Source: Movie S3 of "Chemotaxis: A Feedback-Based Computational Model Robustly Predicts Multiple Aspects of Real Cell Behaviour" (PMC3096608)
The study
The authors build a computational model of cell movement and chemotaxis based on feedback loops that control pseudopods, and compare the simulated cells with real migrating Dictyostelium cells, with and without chemoattractant.

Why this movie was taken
It shows real cells, for comparison with a simulation of a sudden, uniform rise in attractant. The cells are Dictyostelium (described as similar to the AX3 cells developed for 4 h used elsewhere in the paper), transfected with an extrachromosomal vector expressing GFP-lifeact, which labels filamentous actin (shown in greyscale, brighter where there is more label). They first migrate randomly without stimulus; then the chemoattractant cAMP is suddenly added to the whole field, so there is no intended gradient. The frame at which cAMP is added is not stated. Single panel, Olympus confocal microscope, 60x 1.4 NA objective. The movie file has 219 frames; frame interval and scale are not given.

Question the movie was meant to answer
What do the actin distribution, cell shape and protrusions look like before and after a sudden uniform addition of cAMP, and does anything change over time?

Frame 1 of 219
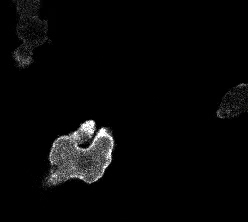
These Dictyostelium cells crawl by polymerising branched actin, largely through the Arp2/3 complex, against the membrane to push out pseudopods, while myosin II contracts the cortex at the flanks and rear. Even without attractant they keep making pseudopods, often by splitting existing ones, so unstimulated cells wander. Starved cells sense cAMP through G-protein-coupled receptors all over their surface, which feed into Ras and the actin machinery. A sudden uniform rise gives no direction, so it tests how the protrusion machinery responds when the whole surface is stimulated at once.

This cell is presumably still unstimulated, and its F-actin is polarised rather than uniform. Lifeact is densest in two blunt protrusions flanking a deep cleft, probably competing pseudopods from a split front, although a section through a macropinocytic cup could look similar. A thinner actin cortex outlines the body, stronger along one flank, and a tapered, moderately labelled extension opposite the protrusions is probably the uropod. The diffuse interior signal is likely unbound reporter, since lifeact also binds G-actin. Two neighbours are much dimmer, probably because extrachromosomal plasmid copy number varies between cells, so their brightness cannot be compared as actin content. A single frame cannot confirm which protrusions are advancing.

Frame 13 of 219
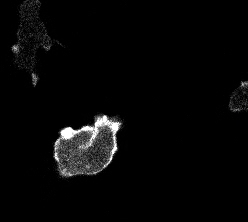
The cell closes its cleft by bringing the two actin-rich protrusions together, then redistributes F-actin. Their tips thicken with lifeact and meet, and the enclosed pocket narrows to an actin-lined seam. This fits cup-like closure better than my earlier reading of competing pseudopods, one of which would usually retract. One optical section cannot show whether fluid was internalised. Meanwhile the tapered rear draws in, probably by myosin II contraction, and the body rounds up.

From about frame 11 a dense actin bud erupts on a previously quiet stretch of edge. By frame 13 the cortex is modestly brighter around much of the perimeter, small projections arise at the old front, and the interior dims, suggesting that reporter moves from cytosol onto new filaments. Both dim neighbours carry edge foci too, but out of step: the larger one has one at the start, gains a flank focus from about frame 4 and another at its lower tip by frame 9, and only the smaller cell brightens with the bud. All three cells keep protruding. This staggered timing favours spontaneous protrusion, although an early cAMP response, which in other work includes rapid cortical polymerisation, cannot yet be excluded.

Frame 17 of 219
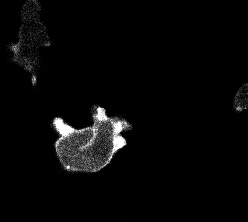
The cell now concentrates actin assembly into several separate pseudopods. The bud elongates into a blunt finger packed with lifeact, a slight thickening on the opposite flank swells into a second dense protrusion, and the old front pushes out a narrower projection beside a fainter, ragged one. Between them the cortex thins, most clearly from the bud to the seam. This fits local self-reinforcing polymerisation, probably Arp2/3-driven, with the sites perhaps competing for shared actin or activators. The rear stays smooth apart from a small actin punctum and its corner rounds off, so some polarity persists.

The seam dims but remains a line with no visible vesicle, so it may be a fold between pressed-together lobes rather than a completed macropinocytic cup.

Multiple pseudopods could follow an early cortical cAMP response. However, the neighbours show no matching burst: one keeps small edge foci, while the other loses one and strengthens another. That weakens the case for a shared stimulus, and spontaneous protrusion remains plausible.

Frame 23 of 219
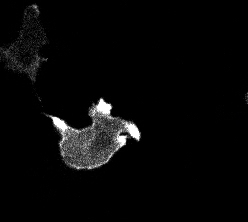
The cell's pseudopods now diverge in fate while its body shifts toward the old front. The ragged front projection fills with lifeact and advances as a dense, curved lobe, whereas the pseudopod beside it shrinks after frame 20. This fits competition for limited actin or activators, with the gap between them perhaps giving the advancing lobe its hooked shape. The upper front protrusion broadens into a pointed actin mass. The finger from the earlier bud stops gaining ground and narrows as the body pulls away; from frame 21 its tip bears a fine thread, either a filopodium or a retraction fibre.

The larger neighbour also trails a thread toward that tip. They nearly align, but contact is not certain.

The internal seam fades without leaving a visible vesicle, so its actin has probably disassembled, though movement out of focus is possible. The rear punctum also disappears. Without a fresh cortex-wide rise or synchronised rounding, these changes favour ordinary pseudopod turnover over a clear cAMP response.

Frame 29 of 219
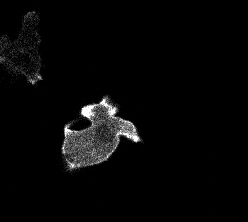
The cell is shifting actin assembly from old pseudopods to new sites. The finger from the earlier bud loses its dense core, thins to a stalk and retracts almost to a corner by frame 29, as its filaments disassemble and the cortex probably pulls in. Its fine thread goes too, as does the neighbour's, so any link between them has been lost. The small front pseudopod is absorbed by about frame 26, while its hooked rival stops advancing: cytoplasm fills it and lifeact shrinks to its tip.

The upper protrusion instead splits. From frame 24 a faint patch on its flank becomes a dense lobe, and its actin mass separates around a cytoplasm-filled centre, consistent with pseudopod splitting.

In frame 29 a faint strand suddenly bridges this lobe and the retracted finger around a dark pocket. A cytosol-filled bleb should contain reporter, so a thin membrane fold is likelier. A small actin focus also forms at the rear corner. This staggered turnover still shows no clear uniform cAMP response.

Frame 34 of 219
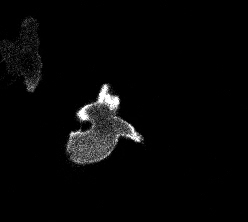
The cell now puts most of its actin assembly into the upper protrusion and is turning that way. Its far branch fills with lifeact and pushes outward, then notches from about frame 32 into a pointed projection and a blunt lobe, a second split within the same front. The flank lobe stays dense and curls back toward the body, narrowing the pocket beneath it.

The former hooked pseudopod is losing out: it thins to a taper, its dense tip becomes ragged, and actin remains mostly along its edges. The rear corner loses its actin focus by frame 33 and rounds in as the body advances, consistent with de-adhesion and myosin II-driven retraction.

The strand across the pocket breaks by frame 30, leaving a stub that soon vanishes, which fits a transient membrane fold or tether. A fainter thread reappears there by frame 34.

The larger neighbour extends its actin-capped end while its opposite end draws in, so both cells remain polarised, without a clear uniform cAMP response.

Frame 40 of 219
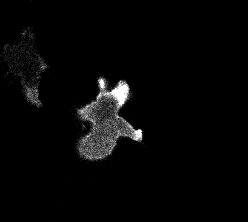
The cell is resolving its latest split in favour of the blunt lobe, which fills with lifeact and lengthens outward from about frame 37. Its pointed sister peaks around frame 36, then loses actin from its base, leaving a dense tip on a thin stalk. The flank lobe also dims and slims to a weakly labelled corner. These opposite fates fit competition between pseudopods, with net disassembly at the losers, though the stalk could partly be leaving the focal plane.

The former hooked pseudopod was not simply losing out, as I suggested: from frame 35 it rebuilds a compact actin cap. The cap barely advances, so polymerisation may be offset by retrograde flow or tension, or the tip may be anchored.

The rear rounds and draws forward, opening the pocket into a shallow bay where the thread almost vanishes. The larger neighbour keeps extending its actin-rich end and gains a small flank focus. Actin remains locally concentrated in both cells, with no clear uniform cAMP response.

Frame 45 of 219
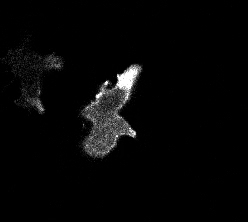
The cell is committing to a single front: the blunt lobe, still packed with lifeact, keeps lengthening outward, and the rear follows. The rebuilt cap on the former hooked pseudopod fades from frame 41 and its tip draws back, so net disassembly and cortical tension now probably dominate there. This strengthens the case for competition between pseudopods, although whether the limiting factor is actin, an activator or an inhibitor cannot be seen.

The stalked sister curls into an actin-rich arc by frame 43, around a pocket facing a small spur on the winning lobe. The arc then folds down into a near-ring and shrinks. This looks like a section through a thin ruffle or an abortive macropinocytic cup; no internalised vesicle appears. Small actin foci persist along the cortex at its base.

The larger neighbour turns its flank focus into a true side pseudopod while its older actin-rich end narrows. With growth and loss occurring together in both cells, a uniform cAMP response still isn't evident.

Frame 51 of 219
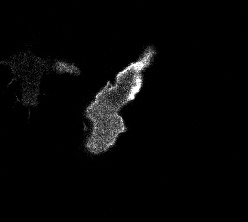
The cell starts a new actin site behind its leading pseudopod, so my view that it was committing to a single front was premature. A compact lifeact patch appears on the flank at frame 47, bulges outward, and by frame 51 spreads forward along the cortex, which fits local, probably Arp2/3-driven polymerisation that reinforces itself. Meanwhile cytoplasm enters the leading pseudopod's base, leaving actin along its edges. Its tip still advances but becomes narrow, dim and blurred, probably through thinning or lifting out of the focal plane, so the dimming need not all be filament loss.

The former hooked pseudopod loses its cap and shrinks to a corner, and the curled ruffle collapses to a small spike without a visible vesicle.

The larger neighbour lengthens its side pseudopod while its older end loses actin and retracts, leaving fine threads, probably retraction fibres. Both cells thus redirect protrusion locally, still without a clear uniform cAMP response.

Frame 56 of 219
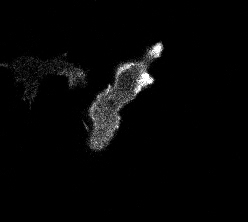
The cell now sustains two separate actin assembly sites at its front. The flank patch stops spreading along the cortex from about frame 53 and gathers into a dense, pointed pseudopod, as expected if assembly that first spread sideways is now confined to one spot and pushes outward. The leading pseudopod regains a compact lifeact cap from frame 52 while its neck dims. Its earlier faintness was therefore probably not a lasting loss of filaments; renewed polymerisation, return to focus, or both could explain the recovery. If these pseudopods compete, neither has yet suppressed the other.

Behind them, the former hooked pseudopod's corner flattens into the flank and the rear narrows and edges forward, consistent with myosin II-driven contraction.

The larger neighbour fills its side pseudopod with cytoplasm; the tip broadens, bends and loses its concentrated actin as the older end keeps retracting. Strengthening in one cell and dilution in the other again argues against a synchronised cAMP response.

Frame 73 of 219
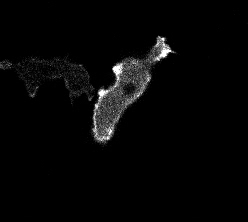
The cell abruptly switches from local to cortex-wide actin assembly as both cells nearly stop moving, the first convincing candidate for the cAMP response. Up to frame 59 it still turns over pseudopods: the flank pseudopod loses its dense core while a new patch swells on the opposite side of the front. At frame 60 lifeact lines nearly the whole perimeter, including the previously weak rear, and the interior dims by almost a third in that one step, as expected if reporter moves onto new cortical filaments. The outer edge keeps the same sharpness, so refocusing alone is unlikely. Receptors all over the surface, signalling through Ras, could drive this.

The larger neighbour responds together: the diffuse actin in its leading lobe disperses, and averaged frames show its edges becoming brighter than its interior. Boundary movement falls by more than half in both cells and the bright cell's leading tip stalls, matching the "cringe" named in a companion movie's caption. This shared change points to a stimulus reaching both cells, although the addition itself is not marked.

The rim then fades gradually. By frame 73 the interior has recovered, two compact buds stand on one flank and the leading tip splays into actin-rich points, which fits adaptation of the first actin response while both cells remain slow.

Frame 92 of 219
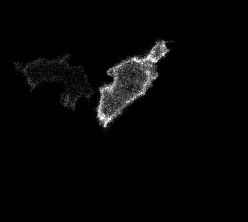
The cell dismantles its two flank buds and then assembles actin around the cortex a second time. The buds lose their dense lifeact by frame 79. By frame 83 nearly the whole edge is brighter, with the strongest patches at the lower bud site, beside the neck of the leading pseudopod and at the rear, while the interior darkens somewhat as reporter probably binds new filaments. The rise builds slowly, unlike the one-step onset at frame 60. It is still present at frame 92, when the patches have evened out and a ruffled double edge lines the far flank.

The leading tip gains no ground and bears fine threads, while the rear sharpens and draws forward, so the body shortens by about an eighth, probably by myosin II contraction. The larger neighbour also moves slowly and its far end retracts, so both cells are still largely stalled.

This is therefore probably a later phase of the response that began at frame 60. In other work, a global cAMP stimulus gives a brief first F-actin rise, rapid depolymerisation and then a second rise (PMC3795335). The unknown frame interval prevents a match in seconds.

A dark, reporter-free compartment disappears between frames 89 and 92, perhaps a contractile vacuole emptying or leaving focus.

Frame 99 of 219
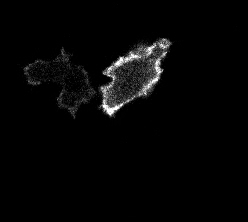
The cell strengthens its cortex-wide actin assembly, and its larger neighbour does the same. From about frame 95 the cell's lifeact rim thickens around nearly the whole perimeter, including the rear, while its interior darkens; a change in overall brightness would not shift both in opposite directions. The neighbour's edges stand out further as its interior dims, and it forms two actin-bearing spikes. This shared rise builds over many frames and comes as both outlines start to change faster again. It therefore looks like the later phase of the response that began at frame 60 rather than a new stimulus, since that onset was abrupt and stalled both cells at once.

Polymerisation everywhere brings little net advance: the leading tip gains almost no ground, while the rear keeps drawing in under a dense actin cap, probably by myosin II contraction.

On the far flank, the inner actin line disappears and a single strong cortex remains at the outer edge, with cytoplasm filling the space. This could be old cortex disassembling behind a bleb or a merging ruffle. A faint, fuzzy projection beside the leading neck is probably a thin ruffle partly out of focus.

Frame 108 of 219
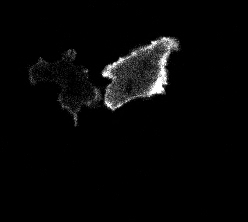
The cell is moving from cortex-wide assembly back to local pseudopods. Lifeact accumulates on the flank below the leading neck from frame 101, and by frame 108 fills a dense, outward-pointing wedge. Meanwhile the rear cap and much of the opposite cortex thin and the interior brightens, consistent with net cortical disassembly releasing reporter and actin while local feedback sustains the wedge. The leading tip also resumes a slow advance, broadening and bending, as cytoplasm fills its neck. The fuzzy projection there merges into a smoother edge, supporting a transient ruffle.

The neighbour changes too: one spike becomes a rounded lobe, the other lengthens into a thin thread, and its edge facing the brighter cell swells with actin. The thread's tip moves outward, so it is probably a filopodium rather than only a retraction fibre.

Both cells are thus protruding again after the stall that began at frame 60. This fits adaptation to uniform cAMP: in other work the second F-actin rise accompanies renewed pseudopod extension (PMC3795335). Ordinary cycles of protrusion could also contribute.

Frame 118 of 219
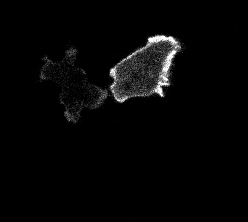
The cell shifts its main actin assembly from the flank wedge back to the leading end. The wedge divides into separate points by frame 111, then its upper part hollows and loses lifeact, leaving short, actin-rich spikes by frame 118. Meanwhile the ragged leading tip fills out, and from about frame 113 lifeact builds into a broad crescent around it. This fits competition among protrusions, though the strong band linking tip and wedge suggests one wide active zone. The opposite flank thins to a narrow cortex, and the rear draws in, so polarity is recovering.

The rear cap seems to detach in frame 110 but is rejoined in frame 111, so a brief focus shift is likelier than fragmentation.

The neighbour's thread swells from its base into a blunt lobe, so it became a pseudopod rather than staying the filopodium I proposed. Its actin-edged side follows the brighter cell's retreating rear, while its far end retracts. Contact or attraction to secreted cAMP is possible but unproven.

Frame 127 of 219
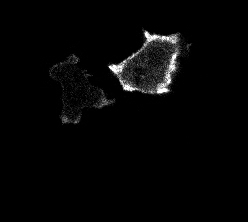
The cell builds up cortical F-actin again, this time concentrating it at several corners rather than evenly. From about frame 121 lifeact thickens along much of the front and rear while the interior darkens, consistent with reporter moving onto new filaments. The smooth leading crescent flattens and sprouts a spike at one shoulder, the wedge's separate points merge into a dense corner, and a rear bud sharpens into an actin-rich point. Several sites therefore remain active together, and none clearly wins.

The front gains almost no ground while the lower rear draws in, so the cell becomes compact and angular, probably under myosin II-driven tension between adhesive corners; my reading of recovering polarity was premature. A faint strand beyond the front is probably a thin ruffle partly out of focus.

The neighbour narrows its broad facing edge into an actin-rich spike. This could be a later, patchy phase of the cAMP response, but repeated cortical rises make spontaneous actin fluctuations plausible too.

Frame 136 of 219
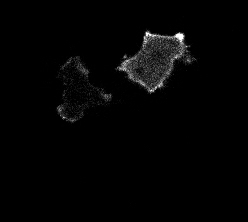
The cell loses much of its cortical F-actin signal and concentrates what remains at one front corner. Between frames 127 and 136 the lifeact rim thins on both flanks and the rear while the interior brightens slightly, as expected if net depolymerisation returns reporter and actin to the cytosol. Its optical section also shrinks by about a fifth and total signal falls in both cells, so rounding or lifting out of the focal plane, or bleaching, probably accounts for part of the loss. Against this decline, the front shoulder nearest the faint outer strand condenses into a dense knob by about frame 133, while its opposite shoulder's spike shortens. Such a survivor fits local self-reinforcing assembly, although the knob has barely advanced. Cytoplasm instead bulges just behind it, toward the strand, which persists as a fuzzy patch, probably a thin ruffle partly out of focus.

The former wedge and rear corners fade and draw in, narrowing the rear, and the rear point frays into fine spikes, probably filopodia or retraction fibres.

The neighbour instead gains actin locally: its spike shortens to a blunt tip while a distal lobe rounds out with an actin crescent. These differing changes suggest that each cell is now following its own protrusion cycle rather than a shared cAMP surge.

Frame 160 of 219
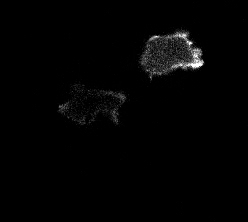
The cell settles on a new front on the side facing the faint outer strand and turns toward it. The strand's fuzzy patch fills in by frame 144 as a lobe edged with lifeact, and by frame 148 actin packs into it and along the adjoining edge. This broad, ragged lobe keeps advancing, extending a pointed lower tip by frame 156. The faint strand was therefore probably the early, partly out-of-focus rim of this pseudopod. I was wrong to single out the shoulder knob as the survivor: it spreads and weakens without advancing. Local positive feedback through Arp2/3 could sustain the new zone as the other sites decline.

Opposite it, the rear corners round in, consistent with myosin II-driven retraction; a fine thread left behind is probably a retraction fibre. The rest of the cortex first fades to about frame 141, then regains contrast by frame 150 as the interior darkens. This milder change comes without a stop in movement, so it looks like ordinary redistribution of reporter. The optical section keeps shrinking, so the cell is probably also becoming taller or leaving the focal plane.

The neighbour fills its forked tip with cytoplasm, sprouts side spikes and keeps a two-pronged front, while its distal crescent disperses by frame 144. Neither cell repeats the abrupt stall of frame 60, so polarised pseudopod cycling has resumed.

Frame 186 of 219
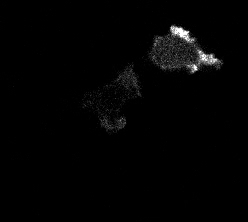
The cell dismantles its broad front, rounds up, and then rebuilds several separate pseudopods. By frame 164 lifeact joins into one band along the advancing edge; by frame 169 it breaks into patches, and by frame 173 only a thin, nearly continuous rim remains around a brighter interior, consistent with net filament loss. The front stalls as the outline rounds, and the optical section reaches its smallest, about half its area at frame 127, around frames 175-181. The neighbour's total signal stays steady then, so this shrinkage belongs to the cell: it probably rounds up or lifts from the surface. Assembly then restarts at small foci and, between frames 182 and 186, lifeact rises sharply in two large protrusions and a smaller one, while the rear stays weak. The leading one first appears as an isolated spot, then joins by a thin neck, so it probably grew partly outside the focal plane.

In other work, uniform cAMP causes brief rounding followed by renewed pseudopods, but this episode is an unlikely response. No strong cortex-wide rise precedes it, and the neighbour keeps extending: its upper prong broadens toward the brighter cell, its lower one gains an actin-edged lobe, and its rear retracts. A spontaneous front collapse and restart is more likely.

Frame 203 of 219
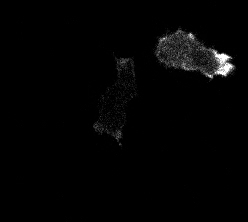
The cell resolves its several pseudopods into one dominant front and elongates behind it. The upper pseudopod loses most of its dense lifeact between frames 189 and 192 while cytoplasm remains in the bulge, so its filaments probably disassemble before the membrane retracts; small points and a thin, probably filopodial spike remain. Meanwhile the leading pseudopod concentrates actin into two patches flanking a dim tip by frame 195. These join across the tip by frame 200, then flank a notch by frame 203, perhaps an incipient split. Cytoplasm widens the neck and the rear advances, so protrusion now carries the body forward. The small underside pseudopod fades last, consistent with competition for shared actin or activators.

The neighbour absorbs its old rear prong and stretches between two opposed actin-marked ends, with neither clearly dominant. Neither cell shows a new cortex-wide rise or a stall, so these changes look like ordinary pseudopod selection.

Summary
These Dictyostelium cells move by concentrating F-actin assembly, probably Arp2/3-driven, into a few pseudopods that split, compete and are dismantled, while the rear draws in, probably through myosin II. Up to frame 59 the bright cell's lifeact was mostly focal: a cleft flanked by two dense protrusions closed (frames 1-13), then pseudopods split and replaced one another (frames 17-59), with only a modest broader rise near frame 13. At frame 60 lifeact lined nearly the whole perimeter, the interior dimmed by almost a third in one step, and both cells nearly stopped moving. The rim faded by about frame 75, then rose again slowly from frame 83 and more strongly at frames 95-105, as movement returned. A flank wedge (frame 108), a leading crescent (frame 118) and several actin-rich corners (frame 127) followed. A new broad front formed by frame 148, collapsed into a rounded outline by frame 173, several pseudopods restarted by frame 186, and one dominated by frame 203. In the last frames that front lost its dense actin (about frames 208-213) while new protrusions grew from the flank (frames 205-219).

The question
The movie largely answers this, although the addition itself is not marked. The best estimate is that cAMP takes effect at frames 59-60. Before it, cells are irregular, with actin in discrete, competing pseudopods and a weaker cortex. At frame 60 actin spreads around the perimeter of the bright cell, the larger neighbour's edges also become brighter than its interior, boundary movement falls by more than half in both, and the bright cell's leading tip stalls until about frame 97 while its rear draws in. The response then changes over time: the first cortical rise fades, a slower second one follows, and local pseudopods return (frames 101-118), with polarised migration by frame 148. This fits global activation followed by adaptation, and the first rise, fall and second rise known from other work on global cAMP (PMC3795335). Later rises and the rounding at frame 173 lack a matching stall in the neighbour, so they are probably not the onset. With two usable cells, no control without cAMP and no time scale, the link to cAMP remains an inference.

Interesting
First, cortical actin rose repeatedly (frames 60, 83-105 and 118-127), but only the first rise was abrupt and stopped both cells. The later ones may be further phases of one response or excitable behaviour of the cortex. I am confident of the rises and the shared stall, less so of the cause of the later ones. Marked cAMP addition, buffer controls and imaging of a Ras-activity reporter with lifeact in many cells would test this.

Second, the upper pseudopod lost its dense lifeact before its bulge retracted (frames 189-192). Filament loss may commit a pseudopod to fail, with contraction following. Confidence is moderate, because focus could contribute: the cell's optical section had halved between frames 127 and 180 and was recovering. Volumetric imaging with a membrane marker, in wild-type and myosin II-null cells, could establish the order.

Third, the neighbour extended an actin-edged side toward the bright cell's rear (frames 108-118) and later broadened a prong toward it (by frame 186). This could reflect secreted cAMP, contact or chance, so confidence is low. Many cell pairs could be compared with adenylyl cyclase-null partners, or under perfusion that washes away secreted signals.

